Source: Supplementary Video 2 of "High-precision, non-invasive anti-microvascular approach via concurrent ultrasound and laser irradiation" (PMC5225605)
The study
The authors apply nanosecond laser pulses and ultrasound bursts to the same spot at the same time, without any injected agent, and test what this does to small blood vessels in chick embryos and rabbit ears.

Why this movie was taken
It belongs to the experiments on vein/artery pairs in the yolk sac membrane of chick embryos incubated to day 3 and cultured in a dish. The laser is at 650 nm, where oxygenated and deoxygenated haemoglobin absorb differently (12 mJ/cm2, 5-ns pulses at 10 Hz); the ultrasound is 1 MHz, 0.45 MPa peak negative pressure, in 10-ms bursts at 10 Hz. Treatment lasted 6 min. Single view through an optical microscope with a 4x objective, recorded at 25 frames/s; no fluorescent marker is described. Printed labels name the vein (upper) and the artery (lower); according to the caption, arrows give the direction of blood flow. No clock or scale bar is seen in the first and last frames, and the playback speed is not stated.

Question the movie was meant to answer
Does the combined treatment at 650 nm change the vein, the artery, both or neither, and if so how and where?

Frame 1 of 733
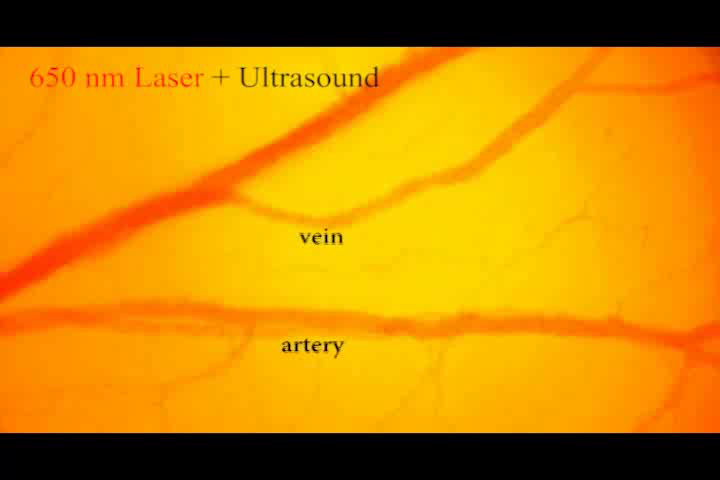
These vessels belong to the chick yolk sac circulation, in which the embryo's heart pumps blood out through vitelline arteries to a capillary network and veins return it. At this stage their walls are thin, mainly endothelium with at most sparse mural cells, and no marker is needed because haemoglobin in the red cells provides the contrast.

The experiment probes whether absorption by blood can confine damage to one vessel. At 650 nm deoxyhaemoglobin absorbs several times more than oxyhaemoglobin; each pulse heats blood and launches a pressure wave, which probably helps ultrasound nucleate cavitation that stresses the endothelium. Which vessel absorbs more is not obvious from its name: the yolk sac takes part in gas exchange, so its veins can carry the better-oxygenated blood, unlike adult systemic veins.

At the outset both vessels look intact and blood-filled. The labelled vein is a slender tributary running unbroken into a larger, darker trunk, while the wider artery gives off fine side branches. Neither shows a gap or surrounding haemorrhage. The vein's paleness probably reflects a thinner blood column, so it does not reveal oxygenation. A single frame cannot establish flow, or whether treatment has begun.

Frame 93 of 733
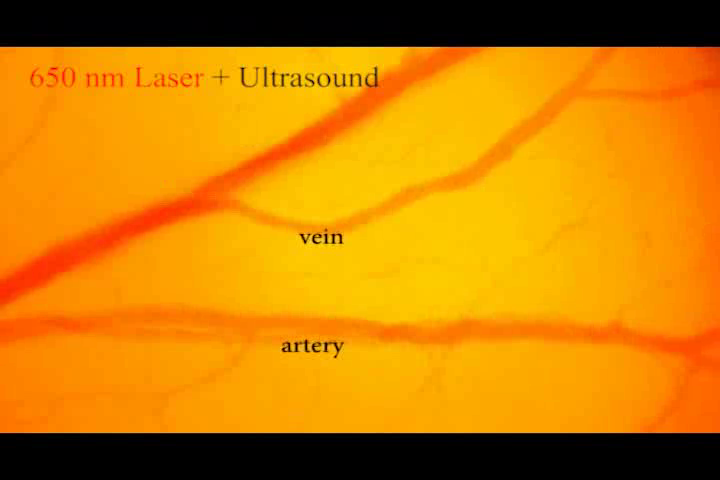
Both vessels keep their blood-filled lumens across this interval. The artery's blood column, including the part beyond the side branch, stays close to its starting width and density. The labelled vein still joins the larger trunk without a break, and no gap or pool of escaped red cells appears beside either. Any endothelial stress so far has therefore not produced a visible breach or closure, though subtler injury or a slowing of flow would not show here.

One view near frame 87 breaks the continuity: the membrane sits displaced and the artery past the side branch looks thin, then the former scene returns at once. A vessel could not narrow, shift and recover this fast, so this is probably a misplaced frame in an edited recording. Playback time may therefore differ from real time.

Treatment may already be under way: a small glow on alternate video lines appears below the artery, as scattered pulse light could, although a passing reflection is also possible. Neither vessel changes with it. The fine side branches fade as the view dims and softens, so their fading is not evidence of lost perfusion.

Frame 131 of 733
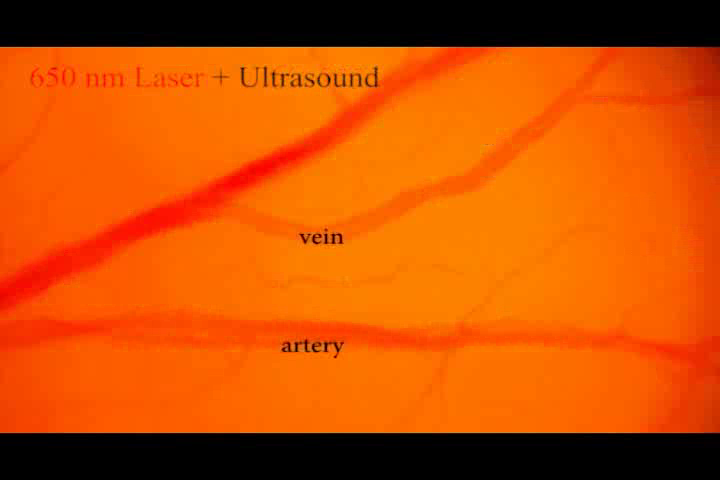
The artery gives the first visible response: beyond the side branch its blood column thins, losing about a fifth of its width and roughly a third of its haemoglobin signal, mostly after about frame 107. Before the branch the column keeps its calibre but grows denser. Less blood past the branch and more gathered before it suggest a higher resistance there. Constriction would do this, but so would a thinner stream of red cells in an unchanged lumen. Dimming alone should not move the two parts in opposite directions, and the mid-vein keeps its signal and width.

The vein's last stretch before the trunk holds a paler, less sharply bounded column, but it fades and partly recovers as focus and illumination vary, so I would not call that treatment damage. No red cells escape from either vessel, and the fine vessels between the pair are visible again, so the small network still contains blood.

Alternate-line flashes now span the full width of the field, which makes laser pulsing more likely than a passing reflection. The order, flashes and then arterial thinning, fits a treatment effect but does not prove cause.

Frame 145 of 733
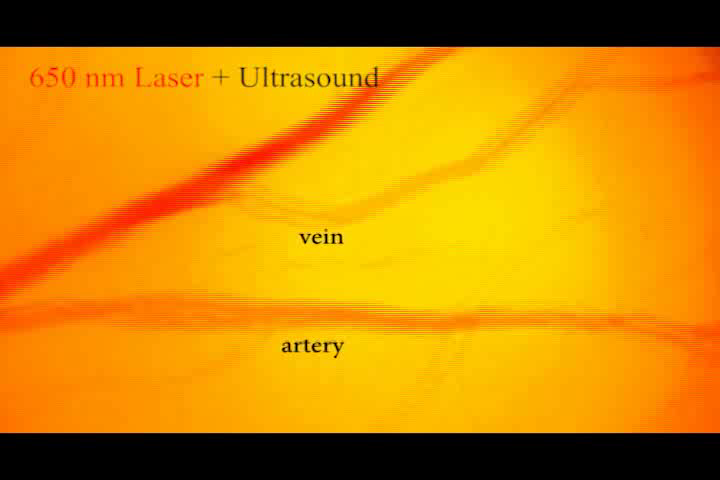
The artery beyond the side branch keeps thinning, to about two thirds of its starting width, while the blood column before the branch stays dense and near its starting calibre. The change is local to one part of one vessel, so neither dimming nor softer focus explains it well. Constriction past the branch, or a red-cell stream narrowing within the lumen, remains possible.

The trunk, vein, artery and fine branches also jump together by about a vessel width, leaving doubled, comb-like edges within single video frames. A shared movement is an external displacement of the membrane: acoustic radiation force or streaming from the ultrasound bursts could do it, and so could embryo movement or handling of the dish. It is separate from the thinning, which began before the jump.

The vein's last stretch before the trunk, which had looked pale, is traceable again just before this jump, which weakens any reading of lost tone or sparse red cells there. Its present pallor comes with a bright glow between the pair that also washes out the artery. No escaped red cells collect beside either vessel.

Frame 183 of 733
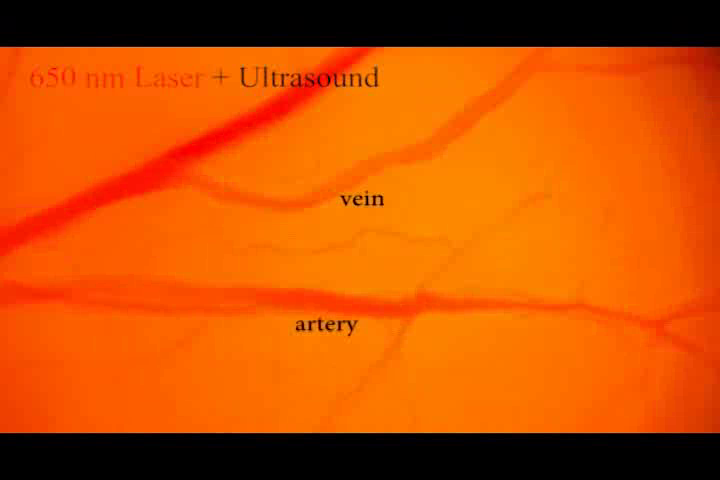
The artery's blood column beyond the side branch thins further, to about 60% of its starting width and just over half its starting haemoglobin signal, while blood before the branch grows denser, to about one and a half times its starting signal. The thinning survives the sharper focus at the end of this interval, so blur did not create it. The tapered stretch is still filled, so the artery is resisting flow or carrying a slimmer red-cell stream and is not yet blocked.

The vein again holds a continuous column all the way to the trunk and keeps its calibre, so its earlier pallor was mainly optical. The small vessels between the pair and those crossing the artery are sharply traceable, and no escaped red cells surround any vessel. The visible response is therefore arterial.

The membrane shifts again, then settles in a new position instead of springing back. Repositioning of the dish now seems at least as likely as an ultrasound push, although sustained streaming could also hold it displaced. Part of the artery shows two darker strands flanking paler blood, probably layered streams or overlapping channels. Alternate-line flashes recur, consistent with continued pulsing.

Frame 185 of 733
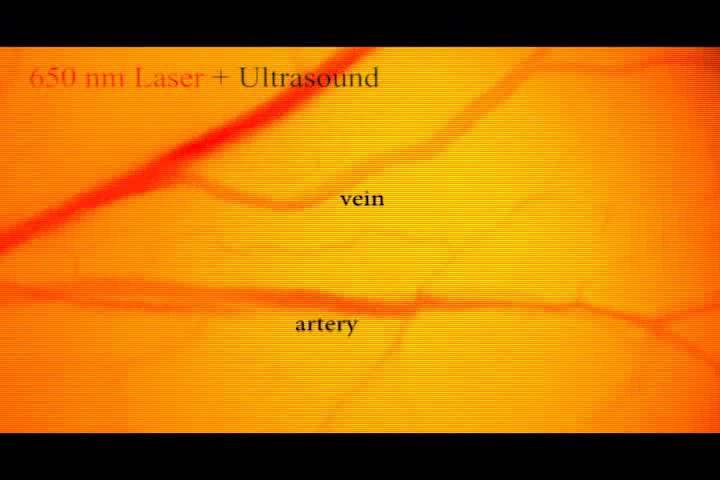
The vein and artery do not visibly respond over this very short interval, probably under a tenth of a second. Both stay in place and keep their blood columns and calibre, and no red cells escape, while another alternate-line flash brightens the whole membrane. The blood in the large trunk stays dark and the vein and artery pale, as expected if extra light washes out thinner blood columns. This is therefore not evidence of emptying, or of which vessel absorbs more at 650 nm.

The flash is consistent with a laser pulse caught by one interlaced video field. However, it lasts into a second frame, longer than a 5-ns pulse should, so the recording either repeated it in conversion or caught a slower change in light.

The membrane does not jump with this flash, so a flash alone need not displace the vessels. That leaves ultrasound or handling as likelier causes of the earlier shifts.

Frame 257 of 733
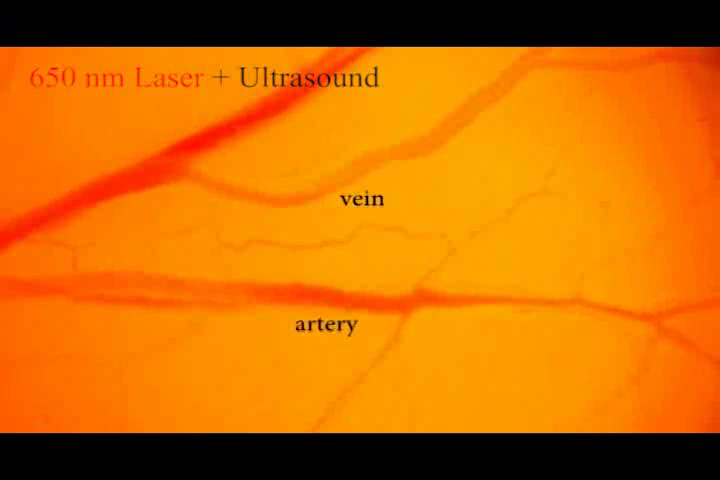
The artery's narrowed state persists: beyond the side branch its blood column is about half its starting width, while the column before the branch stays dense. This taper was not part of the vessel at the outset, when the artery was nearly as wide beyond the branch as before it, so it is an acquired change and not branching anatomy. It has slowed to a near plateau, as a held constriction or a stable slim stream of red cells would give.

The vein stays continuous and keeps its calibre, and no red cells pool outside either wall, so any injury has not become a leak. Once the flash passes, the blood columns darken and the fine vessels between the pair reappear within about half a second of playback. Extra light had therefore washed out their haemoglobin contrast, and their red cells had not left.

The artery's two darker strands around paler blood persist throughout, which makes overlapping channels or steady layered streams likelier than a passing disturbance. The membrane drifts only slightly as a unit. One brief alternate-line glint lies off the pair, below the artery, so not every flash can be assumed to mark a pulse reaching these vessels.

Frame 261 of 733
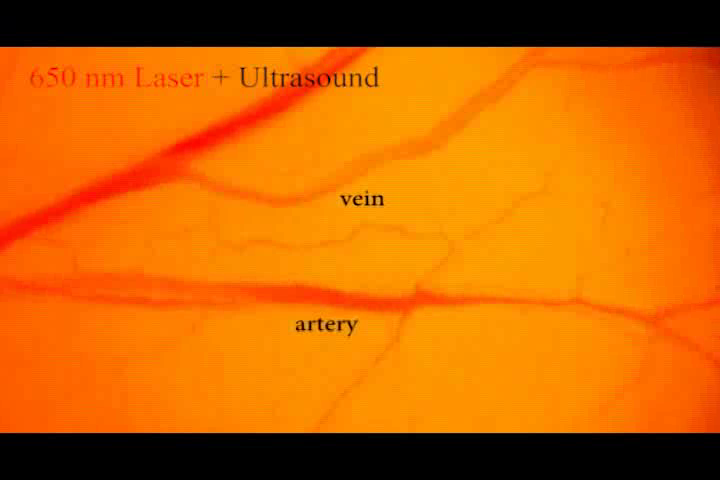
The vein and artery show no further response over these four frames, about 0.16 s if playback is real-time. Both keep continuous blood columns, the artery's paired strands and its acquired narrowing beyond the side branch persist, and no red cells gather outside a wall.

The whole membrane dims and then partly brightens within a few frames, and vessels and empty tissue change together. Red-cell loading could not change everywhere at once like this, so the cause is the light. A 10-Hz laser sampled at 25 frames/s would give a flicker about this fast, though lamp or camera-exposure changes could too, and a time-compressed recording would make the rate meaningless.

Both vessels look marginally slimmer and crisper by the end, but the trunk and fine branches sharpen as well, which points to image sharpness and not to another step of contraction. The state is therefore steady: an artery narrowed past the branch beside a vein of unchanged calibre.

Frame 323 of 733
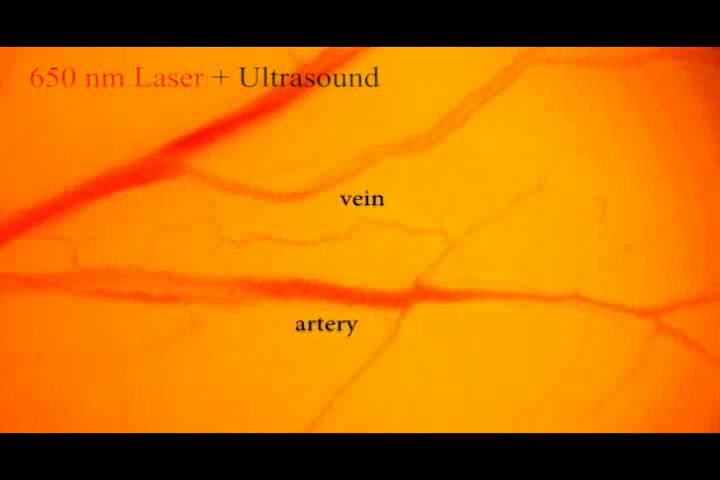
The artery holds its narrowing beyond the side branch over this interval, about 2.5 s of playback, while blood before the branch slowly becomes denser. Farther back, the lower strand is becoming uneven, with a short dark stretch between paler ends, and the rest of the column there is slightly paler. Red cells are probably being redistributed along the artery toward the branch, as expected if outflow past it is restricted.

The fine vessels between the pair remain traceable, so the thinnest visible channels still hold red cells, and no red cells collect outside either wall. The vein keeps its outline and calibre. It looks a little paler at the end, but its contrast rises and falls with the light across the membrane, so a real fall in its red-cell content is uncertain.

Late in the interval the vessels shift together by less than the artery's width, a displacement of the membrane and not a constriction.

The whole movie would last only about 29 s in real time, against a 6-min treatment. It is therefore an excerpt or time-compressed, and the number of pulses these walls have withstood cannot be counted from it.

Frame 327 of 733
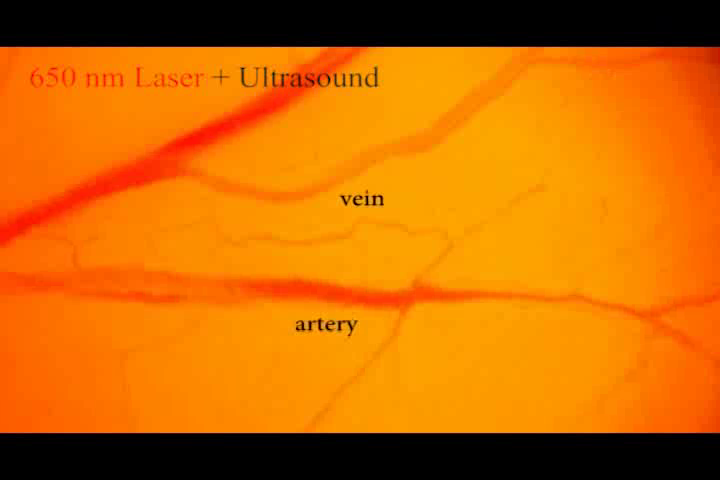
Neither vessel responds further over these four frames, about 0.16 s if playback is real-time. The light across the membrane dims and partly recovers, and the blood columns keep their courses and calibres through it, so brightness sets much of their moment-to-moment contrast. The artery keeps its paired strands, its narrowing beyond the side branch and the short dark stretch in its lower strand. No red cells gather outside either wall.

Faint extra twigs of the fine network between the trunk and artery can now be made out. They are probably existing capillaries revealed by the lower light, since new vessels or recruited flow would be unlikely to appear so fast alongside a change in brightness.

The membrane holds its position through this dimming, so the light change and the earlier displacements need not share a cause. The lasting difference between the two vessels, a narrowed artery and a vein of normal calibre, is unaffected by the flicker.

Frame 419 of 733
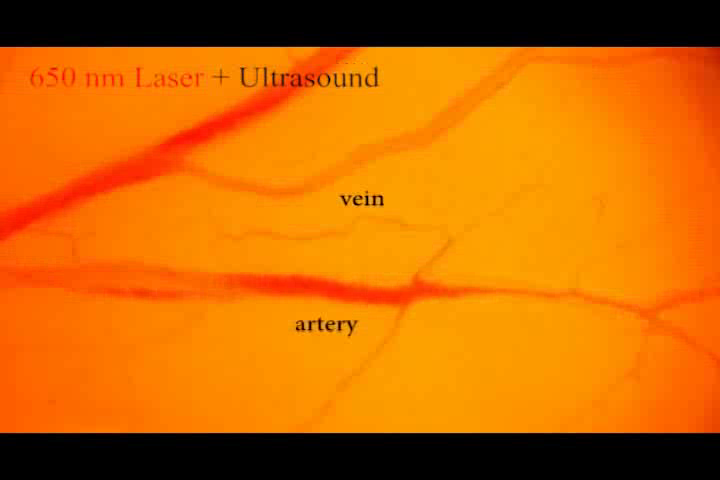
Red cells are piling up in the artery before the side branch: over about 3.7 s of playback the dense segment gains roughly a fifth more haemoglobin signal and its rear end grows backward, away from the branch. Beyond the branch the narrowed column slims a little more and loses some signal. Blood entering the segment without leaving at the same rate would produce both, so outflow past the branch is probably failing while red cells still arrive.

The lower strand farther back keeps its short dark stretch between paler ends, and the blood around it is pale, as if red cells there had moved forward or settled out of slow flow. Softer focus dims the fine vessels over the same period but would not darken the dense segment.

The vein stays continuous to the trunk and keeps its calibre, and neither vessel shows rupture or pooled red cells. The membrane drifts slightly as a unit, and brief glows appear off the pair, below the artery, without any vessel responding.

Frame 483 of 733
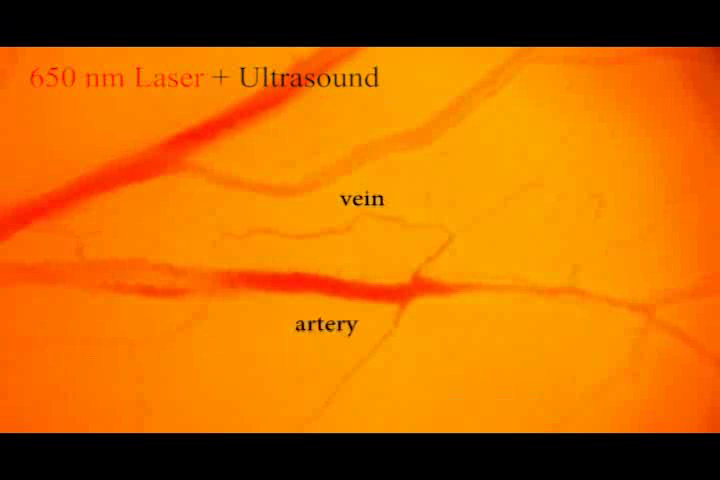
The artery just past the side branch is losing its red cells: over about 2.6 s of playback, at similar light, its haemoglobin signal falls by about half, while the column farther on holds. Before the branch the dense segment goes on darkening and lengthening backward, and the blood behind it pales further. Red cells are therefore collecting in one segment, with less blood on both sides of it, as expected when forward flow fails at the branch. Sharper fine vessels between the pair argue against focus as the cause.

The short dark stretch in the lower strand holds its position. A loose clump in brisk flow should have been carried away, so this is probably slow or stalled blood, or a locally deeper column.

The vein still reaches the trunk as one continuous column with its calibre kept, and no red cells pool beside either vessel. Its last stretch before the trunk has become paler than under similar light earlier, perhaps because less blood drains through the bed it serves, though a small change of focus could contribute. No vessel has ruptured, so the effect is obstruction without bleeding.

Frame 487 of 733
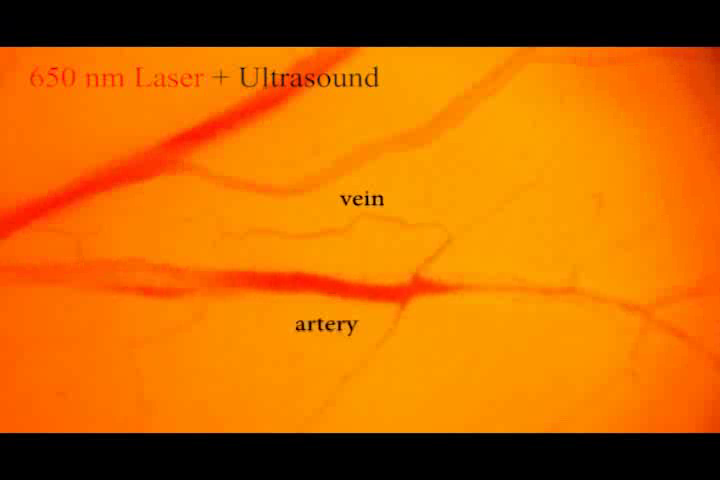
Neither vessel changes further over these four frames, about 0.16 s if playback is real-time. The vein remains continuous with the trunk, the artery keeps its paired strands and outline, and no red cells collect outside either wall.

The thin artery beyond the side branch still carries some blood. Its column stands out as one unbroken line while the whole membrane briefly dims, then pales as the light returns. It is therefore not yet empty, although the return of light only explains the brief paling and not its longer decline.

The dense segment before the side branch and the short dark stretch in the lower strand keep their places and extent through the same dimming. Because the dense segment has darkened over time, its appearance probably reflects packing of red cells more than a lumen that was always deep. For the short dark stretch, deeper lumen and stalled blood remain equally possible.

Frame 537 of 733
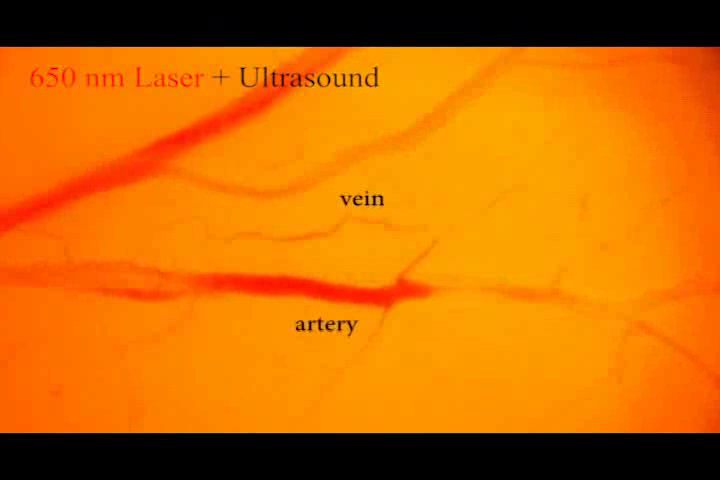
The artery just past the side branch now loses most of its remaining red cells, opening a gap in the column. This stretch was still a faint, continuous line shortly before a bright band crossed the view, and it faded over the next few tenths of a second of playback. The membrane moved by about an artery's width at the same time, but overall light has since returned to near its earlier level, and the dense segment stays sharp and dark, so washout and blur explain the gap poorly.

The blood farther along behaves differently: its column has become broader and no thinner in red cells. Once inflow fails, residual blood there may be slowing and spreading across a lumen no longer drawn thin, or being fed from the fork beyond. That would favour a slim stream in an open vessel over a fixed tight spasm for that part, although softer focus of the finest links could exaggerate the width.

The vein still reaches the trunk and no red cells pool outside either vessel. The dense segment ends bluntly just past the branch, so flow probably stops there.

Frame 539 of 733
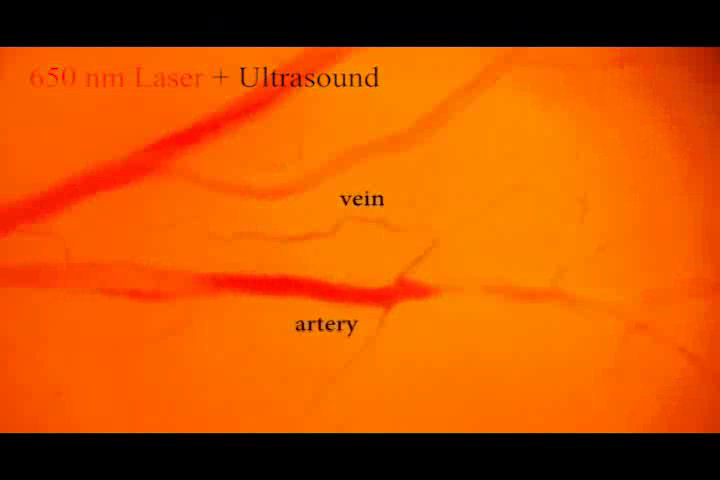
Treatment produces no separate new response over these two frames, about 0.08 s if playback is real-time, but the artery's gap survives a useful test. The whole membrane dims, and the vein and the dense arterial segment keep or gain contrast, yet the stretch just past the side branch stays almost blank between that blunt-ended segment and the thicker column farther on. Earlier dimming brought this stretch back, so washout now explains it poorly. Red cells are sparse there, probably through stopped or diverted flow or a locally squeezed lumen.

Soft focus and compression could still blur the gap's edges, because fine vessels and the artery's farther branches also fade. Blood still fills the artery beyond the pale stretch, which could be continuing supply or blood left standing. The vein reaches the trunk unbroken, and no red cells pool outside either vessel.

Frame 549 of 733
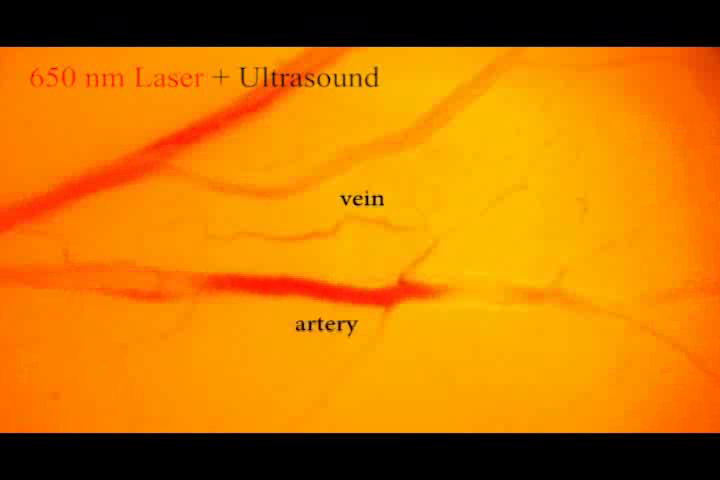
The artery's gap past the side branch lengthens as residual red cells clear from it. Over about 0.4 s of playback, the near end of the farther blood column retreats away from the branch, while the dense segment's blunt tip barely moves. Brighter light probably exaggerates the last step, but the gap does not close when the view dims slightly on the way. Fine twigs beside the artery are sharper now, which weakens the soft-focus explanation.

Residual blood is probably draining onward while few new red cells pass the dense segment, as expected if flow is obstructed or stalled there. At the end, faint bright margins flank a broad pale band, suggesting a cell-poor lumen still open rather than squeezed shut, although compression could create such rims. Stasis, a plug or spasm at the branch remain guesses.

The vein stays continuous, and no red cells escape either vessel, so the obstruction is confined to the artery.

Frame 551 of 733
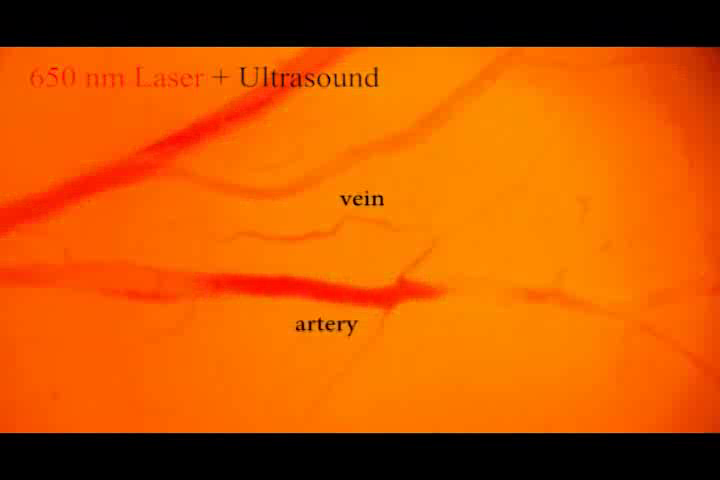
The artery shows no separate new event over these two frames, about 0.08 s if playback is real-time, but the stretch just past the side branch remains short of red cells. The whole membrane dims, which has previously brought back washed-out blood columns, yet this stretch regains only a trace of contrast between the blunt-ended dense segment and the thin blood farther on. The far column's near end stays about where it was, so any further draining is too small to separate from the light change.

The bright margins that flanked the stretch disappear with the dimming. They were therefore probably optical, and my inference of an open, cell-poor lumen was too strong: a narrowed or compressed lumen fits equally well.

Blood remains packed up to the branch and present beyond the gap, consistent with obstructed or stalled flow, though motion of red cells is not resolved. The vein stays continuous to the trunk, and no red cells pool outside either vessel.

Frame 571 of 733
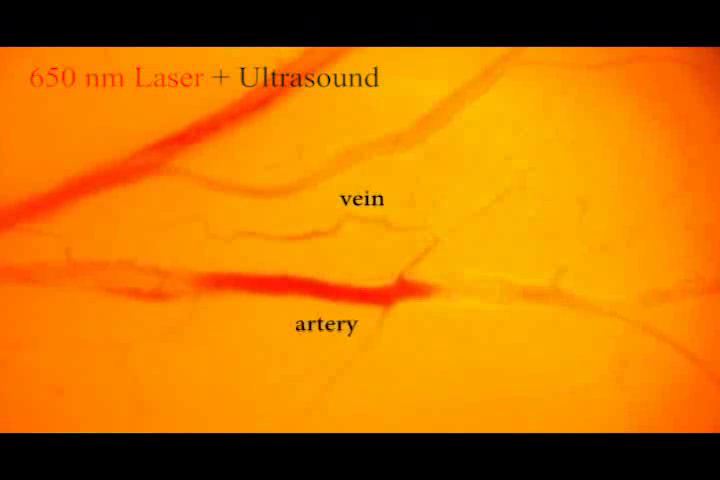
The artery stays depleted of red cells just past the side branch for another 0.8 s or so of playback. The fine twigs at the branch and the small network between the pair become sharper and traceable farther, yet the stretch does not refill. Soft focus therefore no longer explains the gap well, although brighter light still exaggerates its pallor.

The dense segment stays anchored at the branch with paler blood on both sides, but its tip shifts to and fro by a small part of the artery's width. That fits packed red cells being nudged by a pulse without passing, possibly a plug, better than brisk through-flow. The views jump too much in light and position to time these shifts.

A faint, fairly broad band now bridges the gap to the thin blood beyond, so some dilute blood may remain in an open lumen. Its bright edge returned with the light, so I cannot rule out narrowing.

The vein remains continuous to the trunk and keeps its calibre, and no red cells pool outside either vessel. The obstruction is still confined to the artery.

